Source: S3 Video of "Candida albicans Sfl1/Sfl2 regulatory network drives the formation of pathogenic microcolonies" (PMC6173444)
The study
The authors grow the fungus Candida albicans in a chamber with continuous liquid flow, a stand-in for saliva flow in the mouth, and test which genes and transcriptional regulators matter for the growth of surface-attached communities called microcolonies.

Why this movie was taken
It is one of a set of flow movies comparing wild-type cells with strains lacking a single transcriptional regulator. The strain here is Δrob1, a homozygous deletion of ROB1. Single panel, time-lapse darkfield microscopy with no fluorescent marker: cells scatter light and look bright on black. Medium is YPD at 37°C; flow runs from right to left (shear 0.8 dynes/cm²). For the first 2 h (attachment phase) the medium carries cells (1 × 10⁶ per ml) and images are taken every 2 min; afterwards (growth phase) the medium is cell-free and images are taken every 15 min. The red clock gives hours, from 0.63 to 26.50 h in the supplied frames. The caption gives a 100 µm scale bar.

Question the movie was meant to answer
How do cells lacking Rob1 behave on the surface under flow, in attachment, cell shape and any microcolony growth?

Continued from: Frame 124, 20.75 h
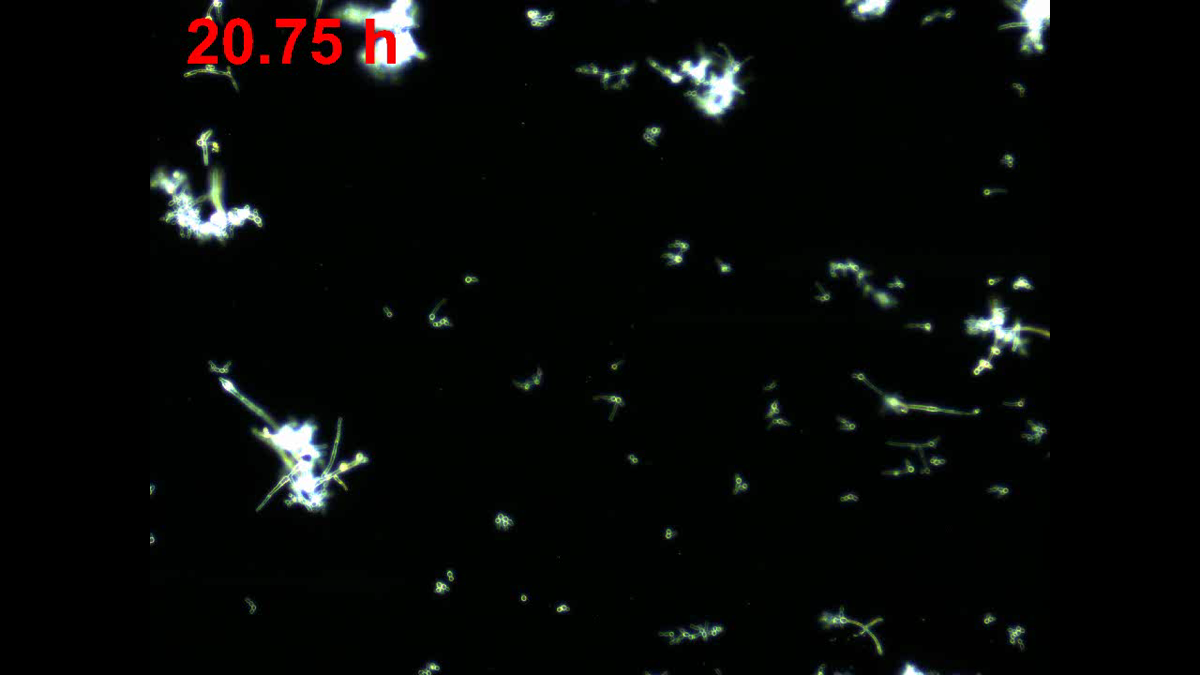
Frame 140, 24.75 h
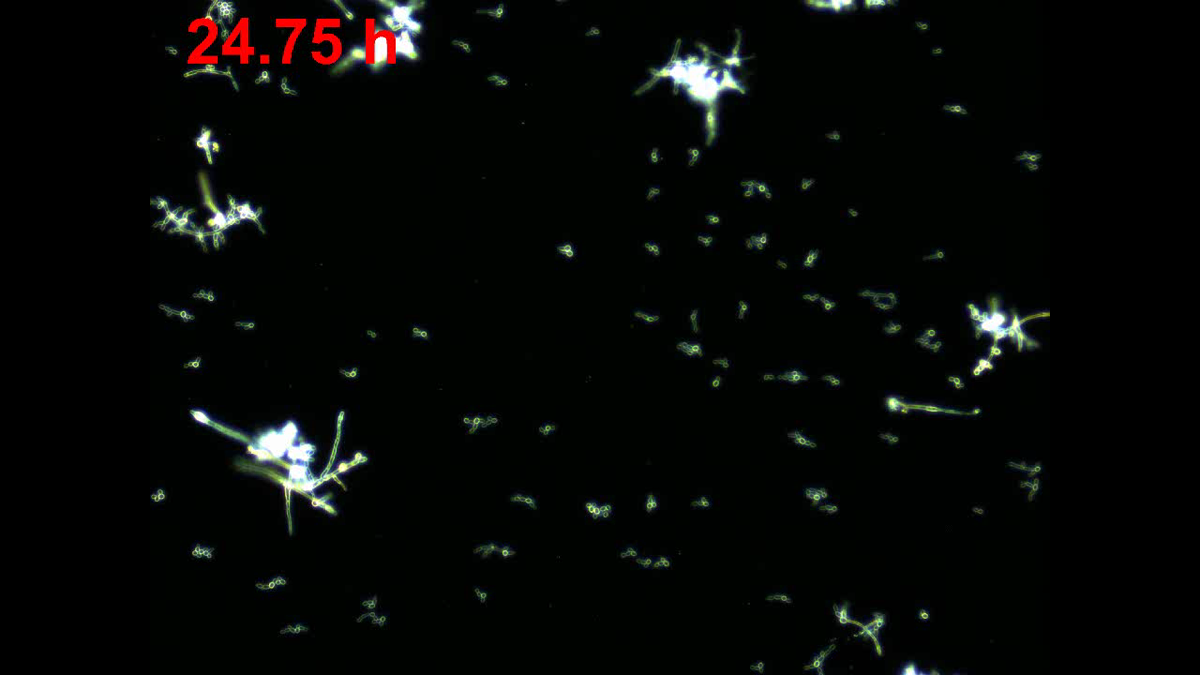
Released Δrob1 cells keep reseeding the surface, but few settlers hold long enough to build anything. Small yeast groups rise from about 45 to 60 by 24.75 h, yet almost none are those seen at 20.75 h. The lower-edge chain I took as lasting growth is gone by 21.00 h. Settlers mostly keep their places from 22.75 to 23.50 h, adding a few buds or short tubes, but most are then replaced by 23.75 h and again by 24.25 h. Unlike the first settlers, whose tubes pointed mostly upstream, most of these carry their tubes downstream, and at least one lengthens that way in place.

The older clusters fail in similar steps. By 22.75 h the left-edge cluster loses a raised mass gathered at 22.00 h, the sparse right-hand filament loses the settler joined to its downstream end, and the lower-left core shifts downstream as its long filament swings toward the flow, without letting go. By 24.75 h the upper-right corner cluster has gone. Such shared timing suggests brief flow disturbances acting on weak bonds.

The top-centre cluster, with lasting anchors, compacts and extends a filament across the flow from about 22.00 h, so polarised growth continues.

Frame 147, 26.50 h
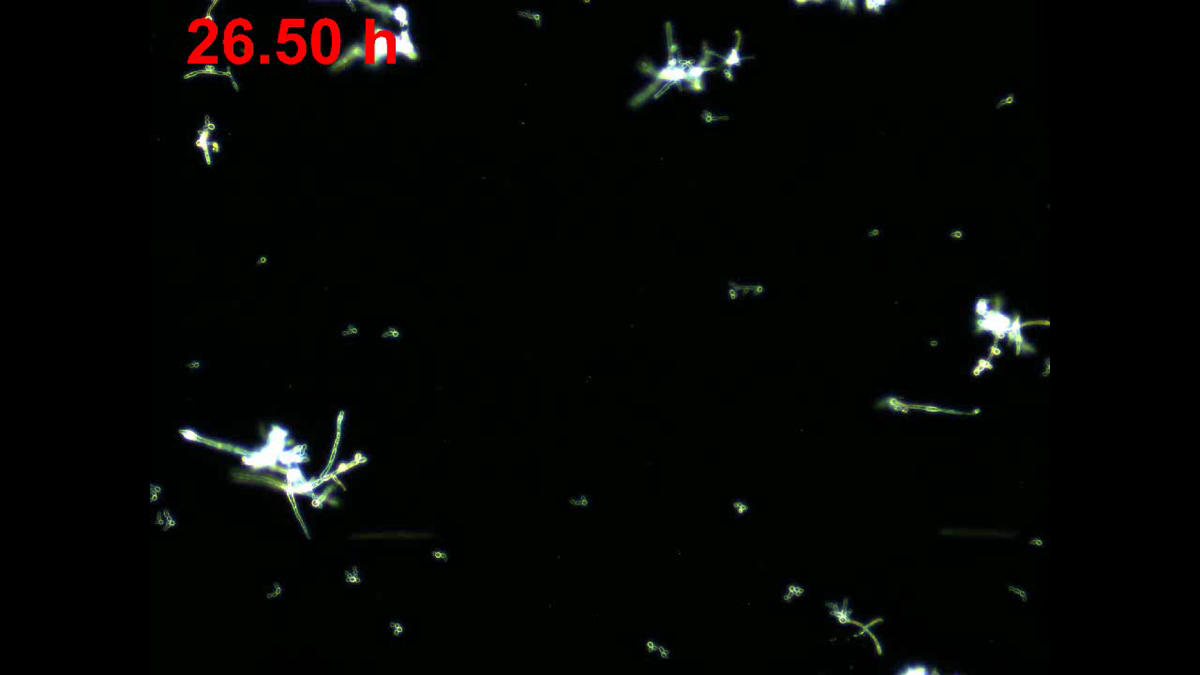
The Δrob1 population ends the movie losing both recent settlers and older biomass, in steps separated by quiet periods. Little moves to 25.00 h, but by 25.25 h the left-edge cluster has vanished whole and many small yeast groups have been replaced. Settlers then mostly hold to 25.50 h, turn over again by 26.00 h, and are sparse by 26.50 h. Such shared timing again fits flow disturbances acting on weak bonds. Faint streaks at 26.25 and 26.50 h are probably released cells passing.

The top-centre cluster's cross-flow filament shortens by 25.25 h. Between 26.25 and 26.50 h the cluster sheds most of its dense core, leaving several filaments. I credited it with lasting anchors; some do persist, but they did not secure the mass above them. The lower-left core survives, while its long filament swings further toward the flow.

Cells lacking Rob1 can therefore attach, filament, bud and reseed, yet here they rarely retain what they build. In the wild-type movie of this set, early losses are as abrupt, but the survivors send out long hyphae and rebuild large colonies by 26 h. The mutant's defect is therefore clearest in what follows the early losses. Weak hyphal extension, weak adhesion or both could explain it, untested here.

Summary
*C. albicans* builds a biofilm by attaching yeast, extending filaments and budding from them; under flow, each cell's drag must be borne by adhesive bonds. Without Rob1, separate yeasts had already attached by 0.63 h, and many carried clear germ tubes by 1.17 h. Filaments elongated strongly until about 3 h; some tips then stalled while others extended past 4.5 h, and lateral budding or branching produced crowded meshes with raised clusters by 5.25 h. Cover peaked at 6.75 h, at about 23% of the field. From 5.25 h, gain and loss competed: clusters grew, probably also by capture, then broke away in broad episodes at 5.25, 7.00, 8.00, 9.25, 10.25 and 11.00 h. Anchored filaments at first regrew (7.50 h), but anchors failed too, and cover fell to about 3% by 12.75 h and stayed at 2–4%. From 12.75 h, small yeast-like cells recolonised the surface, probably as daughters shed upstream, but were repeatedly replaced. At 26.50 h a few clusters, some long filaments and sparse settlers remained.

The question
The movie answers largely. Cells lacking Rob1 attach (0.63 h) and form elongated filaments with many lateral cells (1.17–5.25 h), so neither step strictly requires Rob1, though unlabelled darkfield cannot separate hyphae from pseudohyphae. They also start microcolony-like clusters (5.25 and 7.50 h), but most do not last: compare 7.50 with 10.25 h and 26.50 h. The wild-type movie of the set sharpens this. Wild type also sheds abruptly early, peaking near 8% cover and falling to about 2% by 7.5 h, but its survivors send out long hyphae and reach about 24% by 26 h. The clearest defect is therefore failure to rebuild lasting colonies after early losses. In a similar flow system wild-type cells hold better as hyphae develop (PMC6707306), and rob1 nulls express less HWP1 and HYR1 in other media (PMC10653842), so weak hyphal extension, adhesion or both are likely but untested here. One movie per strain cannot exclude different flow disturbances, and no complemented strain ties the behaviour to *ROB1*.

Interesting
1. About 85% of early germ tubes point upstream, on mothers that mostly stay put, so drag swinging the mother is unlikely. Wild type shows a similar bias, but late Δrob1 settlers (about 22–26 h) mostly carry tubes downstream. The pattern is clear, its cause is not: tube emergence may respond to shear in freshly landed yeast, while late settlers often seem to arrive already filamentous and trail. Reversing or stopping flow during germination, with fast imaging, would separate these.

2. Losses are synchronous, with quiet intervals between. Wild type also loses cells in single steps of a quarter to a half before 7 h, so the synchrony is not specific to this mutant. Clusters may reach a shared load limit, or surges or bubbles may trigger release. Recording pressure and flow, tracking beads, and ramping shear on wild type and mutant side by side, with adhesin genes re-expressed in the mutant, would test both.

3. Two sparse filaments, at the right and lower right, keep an unchanged shaft from about 15.5 to 26.5 h, yet daughters repeatedly appear and vanish at the mother end. They look less like arrested cells than like cells that have stopped tip growth and lose daughters about as fast as they bud. I am fairly sure of the coming and going, less of its cause, since some cells could be captured. Frequent close-up imaging of budding, with viability and nuclear-division reporters, would settle it.

